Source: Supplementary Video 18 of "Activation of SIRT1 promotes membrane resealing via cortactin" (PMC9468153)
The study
The authors injure the plasma membrane of cultured cells and isolated mouse muscle fibres with a laser and film the response, testing the roles of the deacetylase SIRT1, its activator resveratrol and the actin-binding protein cortactin.

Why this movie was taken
It is the control half of a cortactin knockdown pair. A C2C12 mouse myoblast treated with control siRNA (experiments were done 48 h after siRNA transfection) expresses actin-GFP (green, reports actin). Single panel, confocal, 100x oil objective. A 1 x 1 µm area was irradiated with a 405 nm laser, 15 times over 20 s in total; the methods place injury sites near the middle of a concave cell edge not touching other cells. A white box surrounds part of the concave upper edge; its meaning is not stated, but it probably marks the injury region. The methods give images every 5 s for 20 s before injury, images during or just after irradiation, then every 5 s for up to 4 min. No clock or scale bar is visible in the frames supplied.

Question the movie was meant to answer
Does the actin-GFP signal at and around the injured edge change after laser injury in a control cell, and if so how, where and when?

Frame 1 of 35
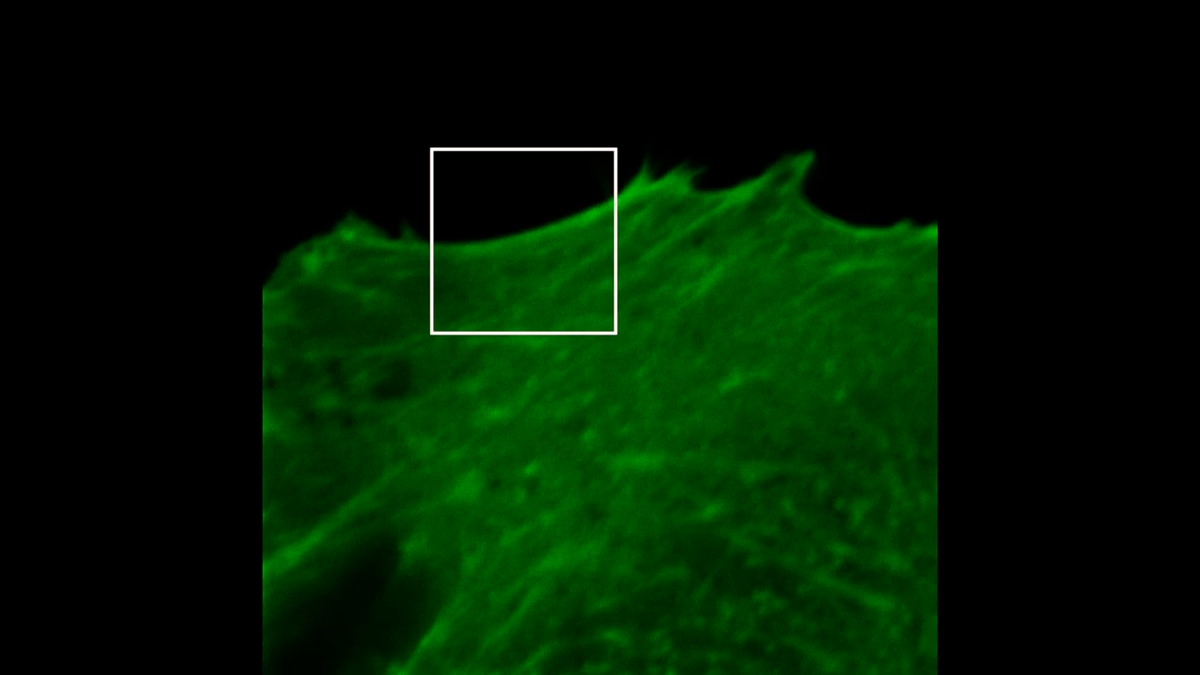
The myoblast holds its shape with a cortical actin network under the plasma membrane and contractile actin bundles anchored to the substrate, and these are what a membrane tear would disrupt. Actin-GFP reports both filaments and unpolymerised monomer, so the diffuse signal filling the cytoplasm is probably largely the soluble pool from which new filaments can be built. In this cell, a smooth, continuous actin-rich band lines the concave free edge inside the box. Such arcs in other adherent cells are tensed between adhesion sites, and the pointed, actin-rich protrusions beside this one fit that arrangement. Oblique bundles resembling stress fibres run inward from the edge, with brighter patches deeper in that could be adhesions or small actin assemblies.

The laser will probably breach the membrane at this arc. In other cells, calcium entering through a tear triggers local cortical disassembly, then vesicle fusion and actin rebuilding that help reseal and restore the edge. Cortactin binds filaments and stabilises Arp2/3-made branches, so knocking it down tests whether that rebuilding needs it; this control siRNA cell supplies the normal response.

The cell appears uninjured now: the edge band is unbroken, with no local actin gap or accumulation, which makes this the likely pre-injury baseline.

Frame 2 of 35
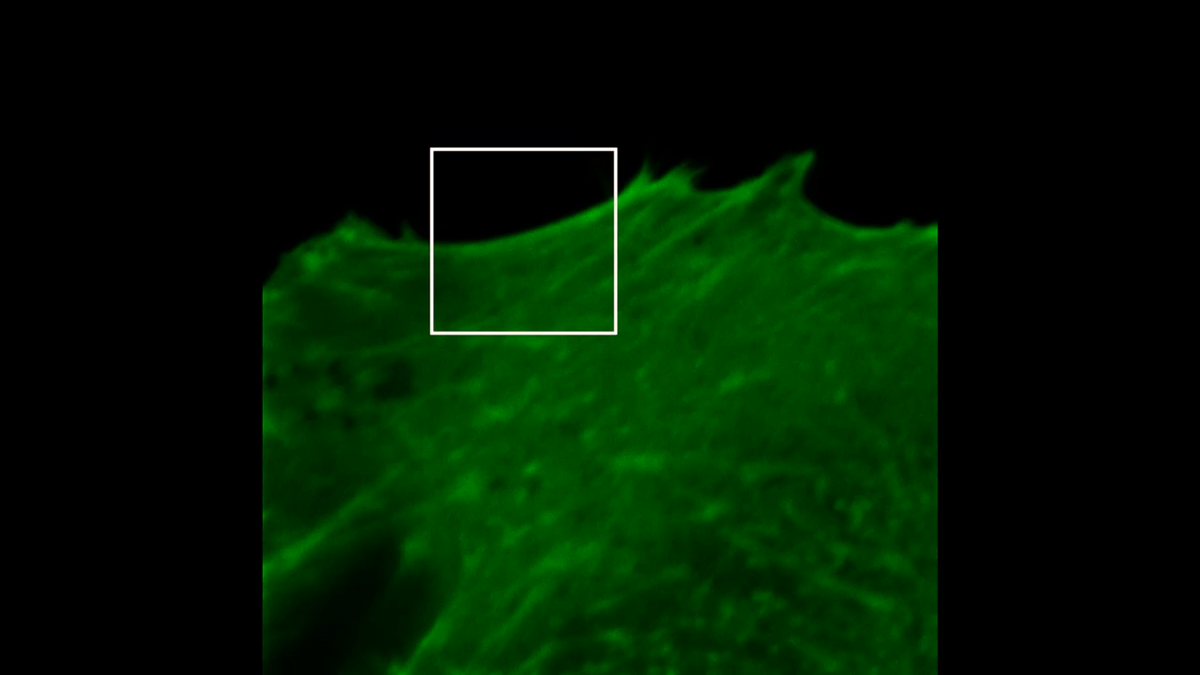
The myoblast's actin architecture is steady over this interval, with no sign yet of a response to injury. The actin-rich band along the concave edge stays continuous and keeps its curvature, so the tension in the arc and its anchorage at the flanking protrusions appear balanced. The oblique bundles and deeper patches also keep their positions, and their slight softening is no more than small focus or noise differences would give.

Filaments in living cells exchange subunits with the soluble pool over seconds to minutes, so an unchanged pattern probably reflects balanced assembly and disassembly rather than inert actin. If the frames are about 5 s apart, as the methods suggest, this is probably still the pre-injury period, and it shows how little the edge drifts unprovoked. A local gap or build-up of actin-GFP appearing later at this arc would therefore stand out from the cell's ordinary turnover.

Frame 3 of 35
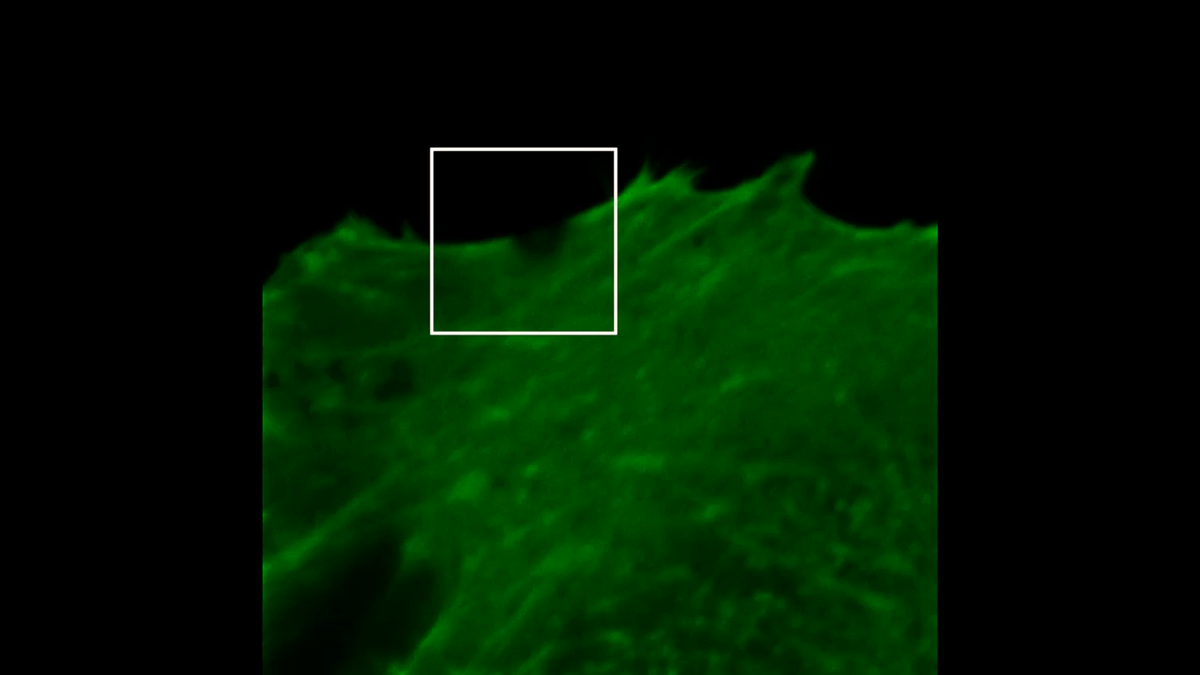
The myoblast abruptly loses actin-GFP at one spot on the concave edge, so the laser has now almost certainly struck it there. The signal falls to about 15% of its earlier level in a half-round notch that interrupts the once continuous marginal band and reaches into the cytoplasm by roughly half its width. The membrane has probably been breached here, though actin-GFP cannot show that directly.

Several processes could empty the notch: direct destruction of filaments, calcium-driven severing, loss of cytoplasm or bleaching of GFP by the 405 nm light. Bleaching alone would hide actin without removing it, but unbleached soluble actin should diffuse back within seconds, so whether the notch refills will help separate these. A faint residual signal suggests it is not entirely empty.

The loss fades off along the band instead of ending sharply: the stretches just beside the notch dim too, more so toward the nearer protrusions, as a bleached or partly disassembled fringe would. Farther away the arc, the protrusions and the deeper patches are unchanged. The band's ends have not visibly recoiled, so the remaining network and its adhesions probably still carry the tension. No actin has accumulated around the notch yet.

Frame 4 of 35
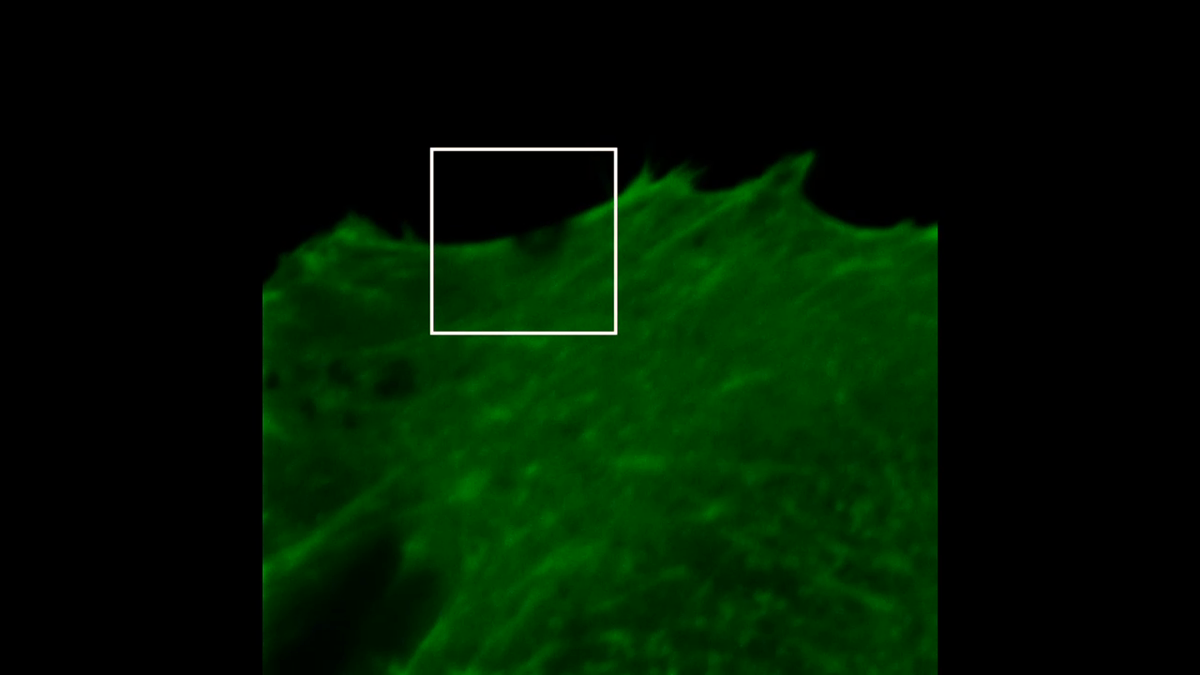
Actin-GFP is starting to return to the damaged spot, most at its centre, but the myoblast has not restored its bright cortex there. A faint signal roughly doubles over much of the notch and traces the original concave contour across it, so the cell margin has probably held its position or been re-covered. The notch is therefore better read as an actin-GFP-poor zone inside the cell outline than as a bite out of the cell.

A weak diffuse return fits soluble, unbleached actin moving in from the surrounding cytoplasm. It explains less well why the return is uneven: a faint spot at the centre of the zone, just under the margin, is already a little brighter than the flanks, though only about half as bright as nearby cytoplasm. Early filament assembly or binding there could contribute, but in a single frame this remains a hint. The side toward the nearer protrusions hardly recovers. Bleaching of slowly exchanging filaments, local filament loss, or thinned or altered cytoplasm could each explain that shortfall.

No actin-rich rim has formed around the injury. The band on either side and the neighbouring bundles keep their places, so the surrounding network still appears mechanically stable.

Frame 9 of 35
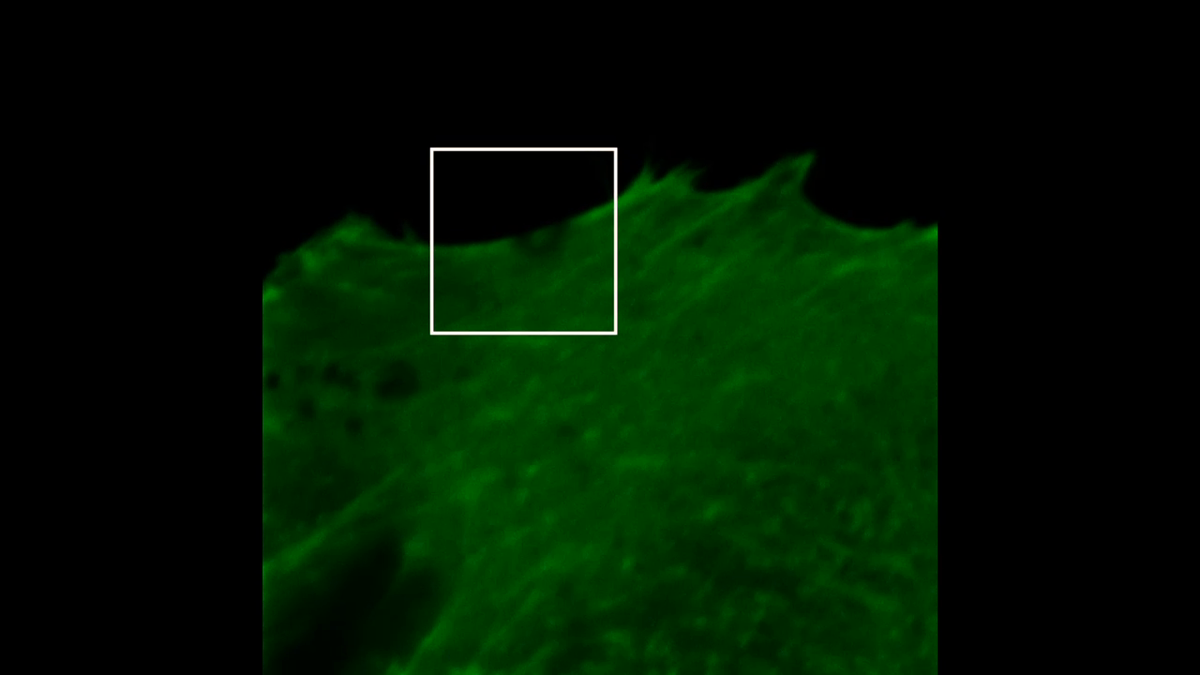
The myoblast is gathering actin at the centre of the injury, which looks more like local assembly than passive refilling. The small actin-GFP patch brightens steadily inside the dim zone just under the margin, from about half to nearly three quarters of the level of nearby cytoplasm, while an actin-poor crescent persists between it and the intact cytoplasm.

Soluble actin diffusing inward should not leave a dimmer surround, so new filaments or binding to something at the wound probably retain it. In Dictyostelium, actin polymerises de novo at membrane wounds, with Arp2/3 contributing (PMC9564287), and cortactin could stabilise such branches here, but vesicles or membrane gathered at the wound could also shape the patch. The crescent may be bleached filaments that exchange slowly, or a locally cleared cortex.

The patch is still dimmer than nearby cytoplasm, and the marginal band remains interrupted, so rebuilding is only beginning. Meanwhile the actin-poor zone shrinks by about a fifth. The concave contour holds without recoil. Deeper actin patches fade and round actin-poor inclusions sharpen, possibly from a slight focus shift.

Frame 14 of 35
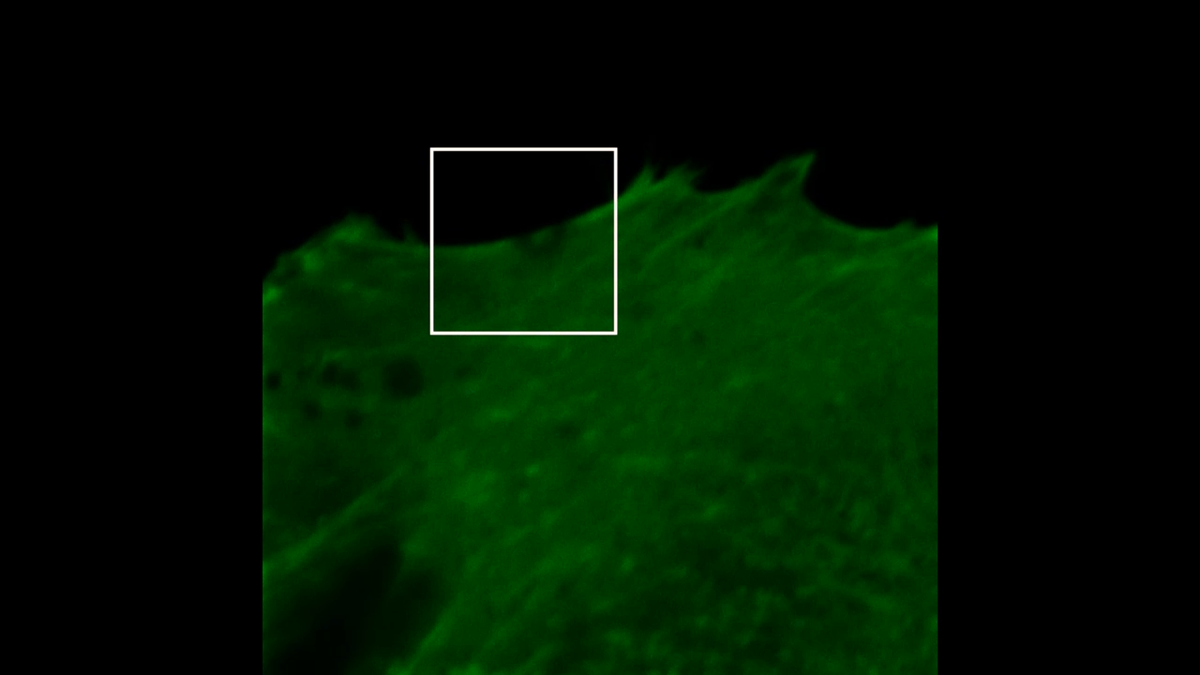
The myoblast keeps adding actin at the wound: the small patch brightens without spreading, so the response is slow and still confined to the injury. The actin-GFP patch stays just under the margin at about the same size, and has risen from nearly three quarters to almost nine tenths of the level of nearby cytoplasm, even though the cell as a whole dims slightly, probably from imaging bleach. This steady rise across the interval argues against a passing fluctuation and favours actin accumulating at the site, either as newly assembled filaments or as a coat on membrane gathered there.

The surrounding actin-poor crescent narrows modestly, by about a sixth in area, and stays clearest toward the side of the nearer protrusions. Soluble actin should have equilibrated by now, so the remaining deficit probably reflects missing or bleached filaments, or locally altered cytoplasm, that turnover is replacing only slowly.

The marginal band is still interrupted, and the concave contour shows no abrupt recoil or advance. Elsewhere the bundles hold their places, with no sign of a cell-wide actin response.

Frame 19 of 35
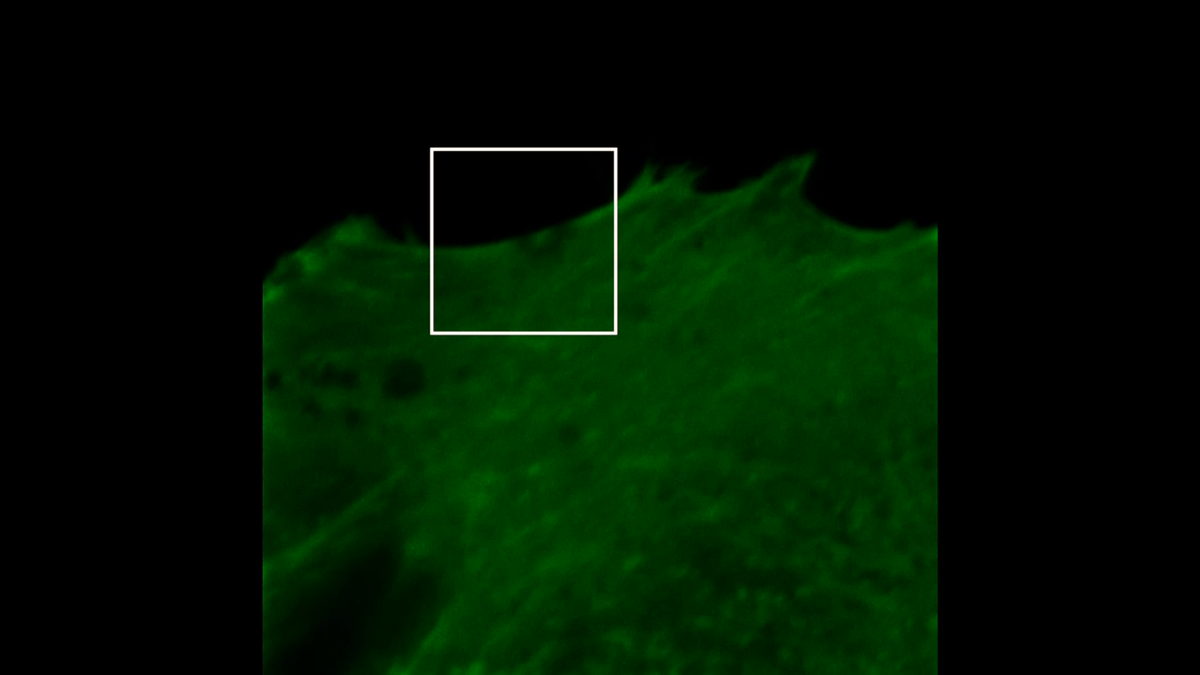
The myoblast is still building actin at the wound and has not reached a plateau: the patch under the margin keeps brightening, without spreading along the edge. Its actin-GFP now matches nearby cytoplasm, having climbed steadily through the interval against a slowly dimming cell, a change larger than frame-to-frame flicker. Because actin subunits usually exchange within seconds to minutes, a rise this gradual probably reflects continued local assembly or binding outpacing loss, although slow replacement of bleached subunits by fluorescent ones, or actin gathering around trapped membrane, would look similar.

The actin-poor surround shrinks further but persists, clearest on the side toward the nearer protrusions, and the marginal band has not been rejoined. Cortical replacement is therefore slow, whether or not the membrane has already resealed, which actin-GFP cannot show. The whole concave margin has settled inward very slightly, by the same amount beside the wound as at it, so this is not a local recoil and the unbroken network probably still bears the tension. Some deeper patches soften, possibly through turnover or slight focus drift, with no directed movement toward the injury.

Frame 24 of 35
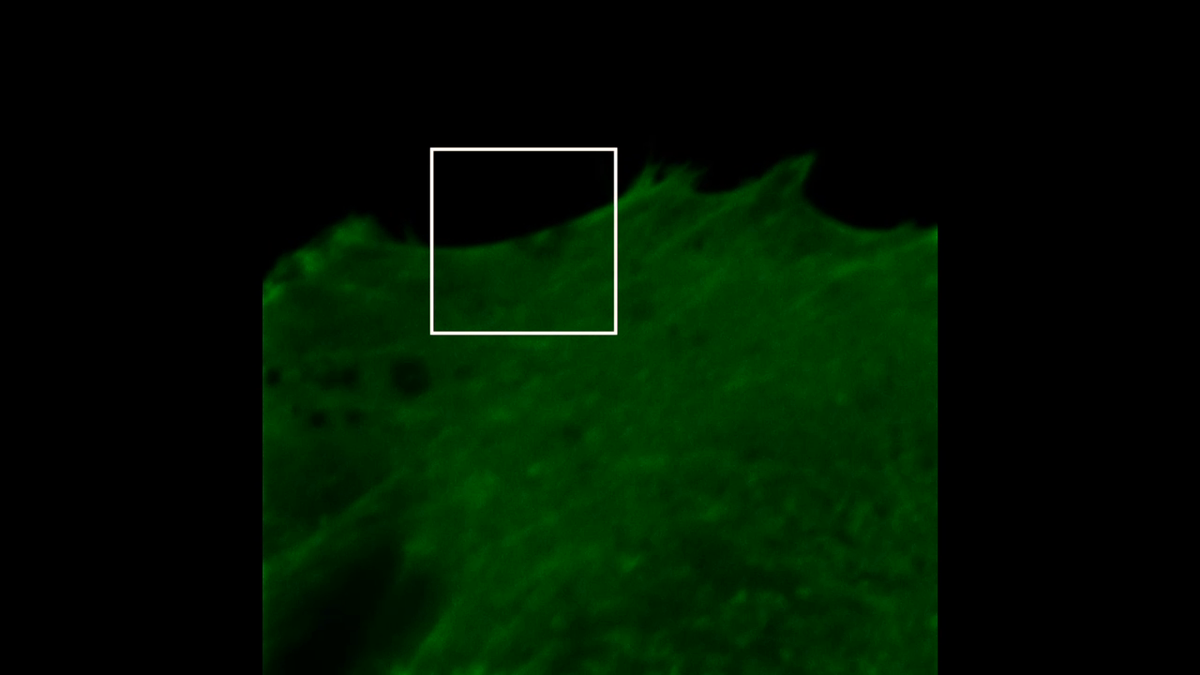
The myoblast brings its actin build-up at the wound close to its limit: the patch gains a last, small amount and becomes slightly brighter than nearby cytoplasm, still without spreading along the edge. The actin-GFP patch stays just under the margin, and the rise is now slowing toward the size of frame-to-frame flicker. The actin-poor zone beside and beneath it keeps shrinking slowly, and the marginal band has not regained its earlier continuity. Assembly coming into balance with disassembly could cap the patch at this level, as could actin filling the binding sites on membrane retained at the injury.

Away from the wound, the round actin-poor inclusions shift slightly and one of the smaller ones becomes clearer. They are probably vacuoles, large endosomes or lipid droplets that exclude actin, jostling in the cytoplasm or passing through the focal plane. None travels to the injury, so they give no evidence of vesicle delivery for repair. The concave contour holds its curvature, which argues against a delayed collapse of edge tension, although the farther shoulder of the arc now has a blunter tip than at first, as slow protrusion turnover or focus drift could produce.

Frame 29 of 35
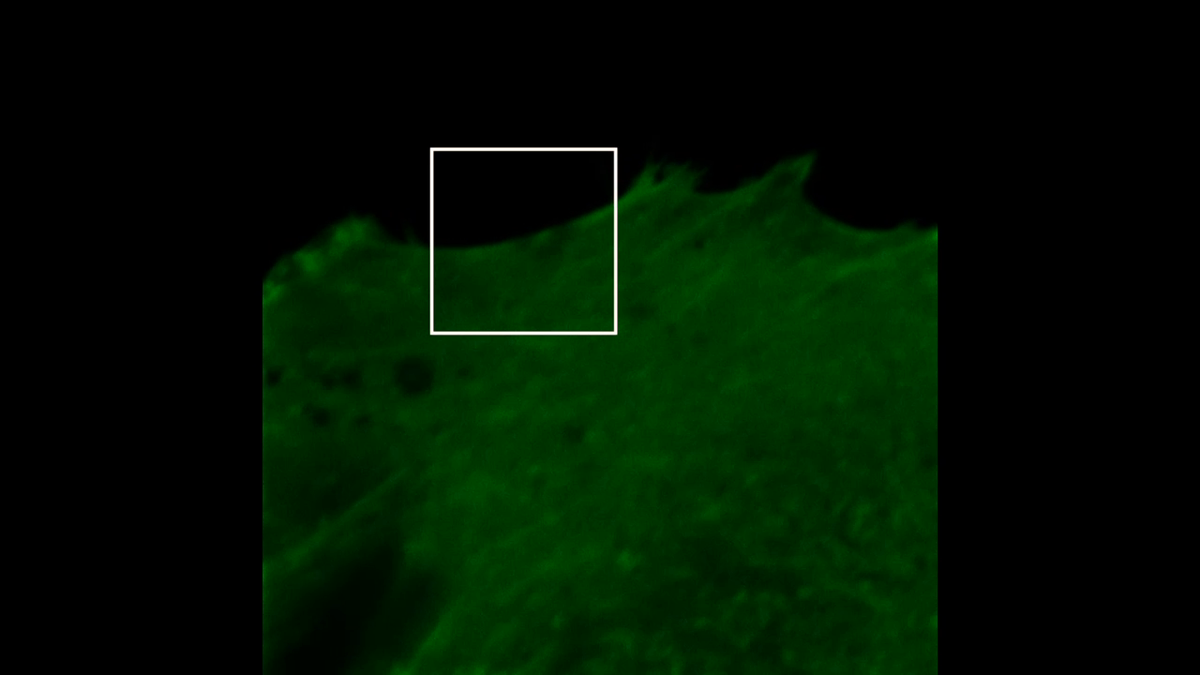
The myoblast's actin patch at the wound has now levelled off, just under the margin and about as bright as nearby cytoplasm or slightly brighter, with the actin-poor zone still beside and beneath it and no continuous bright band restored across the gap. If frames are about 5 s apart, actin has been held there for about two minutes, longer than soluble actin needs to mix, so continued local assembly or binding remains the likeliest explanation. The deficit is slightly shallower than before, mostly beneath the patch and on the side away from the nearer protrusions, which continues its slow refilling.

Deeper in the cell, the actin patches and fine bundles fade together while the large actin-poor inclusion becomes rounder and sharper. This joint change fits the focal plane rising slightly from the substrate-side actin better than cell-wide disassembly, so small brightness changes at the wound should not be over-read. The marginal band weakens along the whole arc too, perhaps for the same reason. The inclusions shift only slightly and none reaches the injury. The concave contour keeps its curvature, so edge tension still appears balanced, while the farther shoulder looks blunter and the thin spike beside it fainter.

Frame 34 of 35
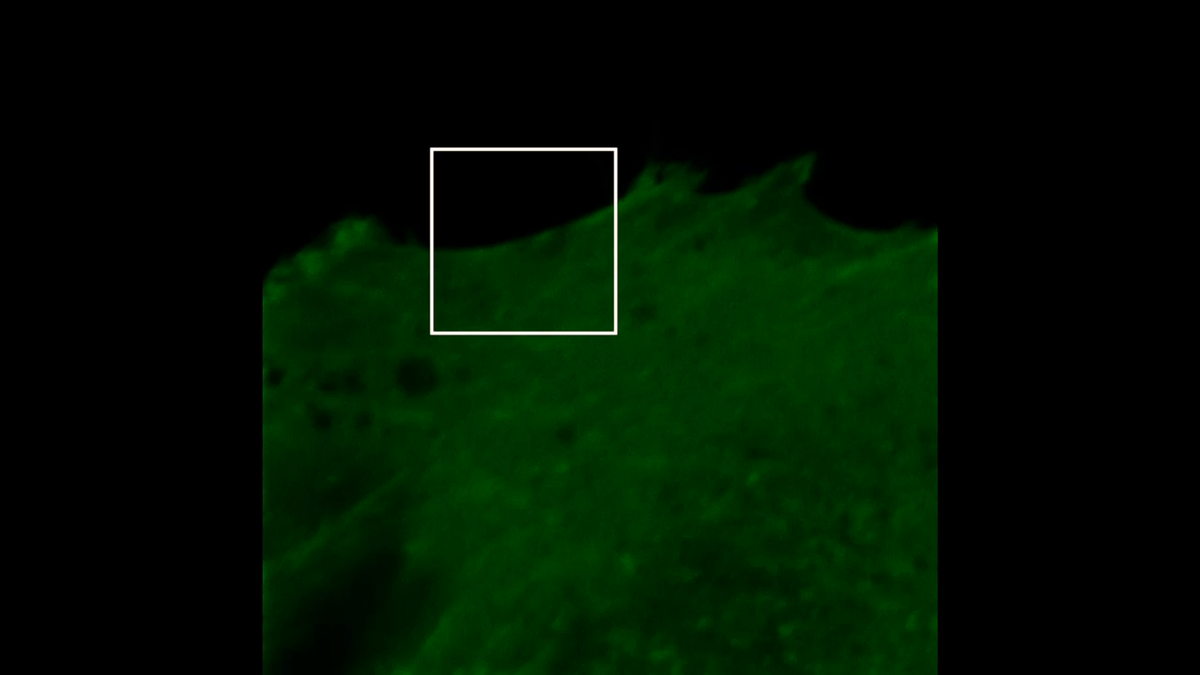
The myoblast ends close to where it has been since about frame 23: it keeps a little actin at the wound without rebuilding the edge as it was. The small actin-GFP patch remains just under the margin, about as bright as nearby cytoplasm, and the remaining actin-poor zone, now smaller than just after injury, does not clearly fill further over this interval. The response therefore had a fast phase, abrupt local loss with partial return, and a slow one, a steady build-up over about twenty frames and then a plateau. Sustained local assembly, perhaps on branches that cortactin stabilises, could hold the patch, but actin bound to retained membrane remains possible, and only comparison with the knockdown can test cortactin's part.

Deeper bundles and patches soften further while several actin-poor inclusions sharpen in place, which fits continued focus drift rather than cell-wide disassembly. The concave margin has crept inward as a whole, by about a tenth of the original notch's width, no more at the wound than beside it. The farther shoulder is now blunt and its neighbouring spike nearly gone, so the edge is slowly remodelling or leaving focus. The cell has stayed mechanically intact, although actin-GFP cannot show whether its membrane resealed.

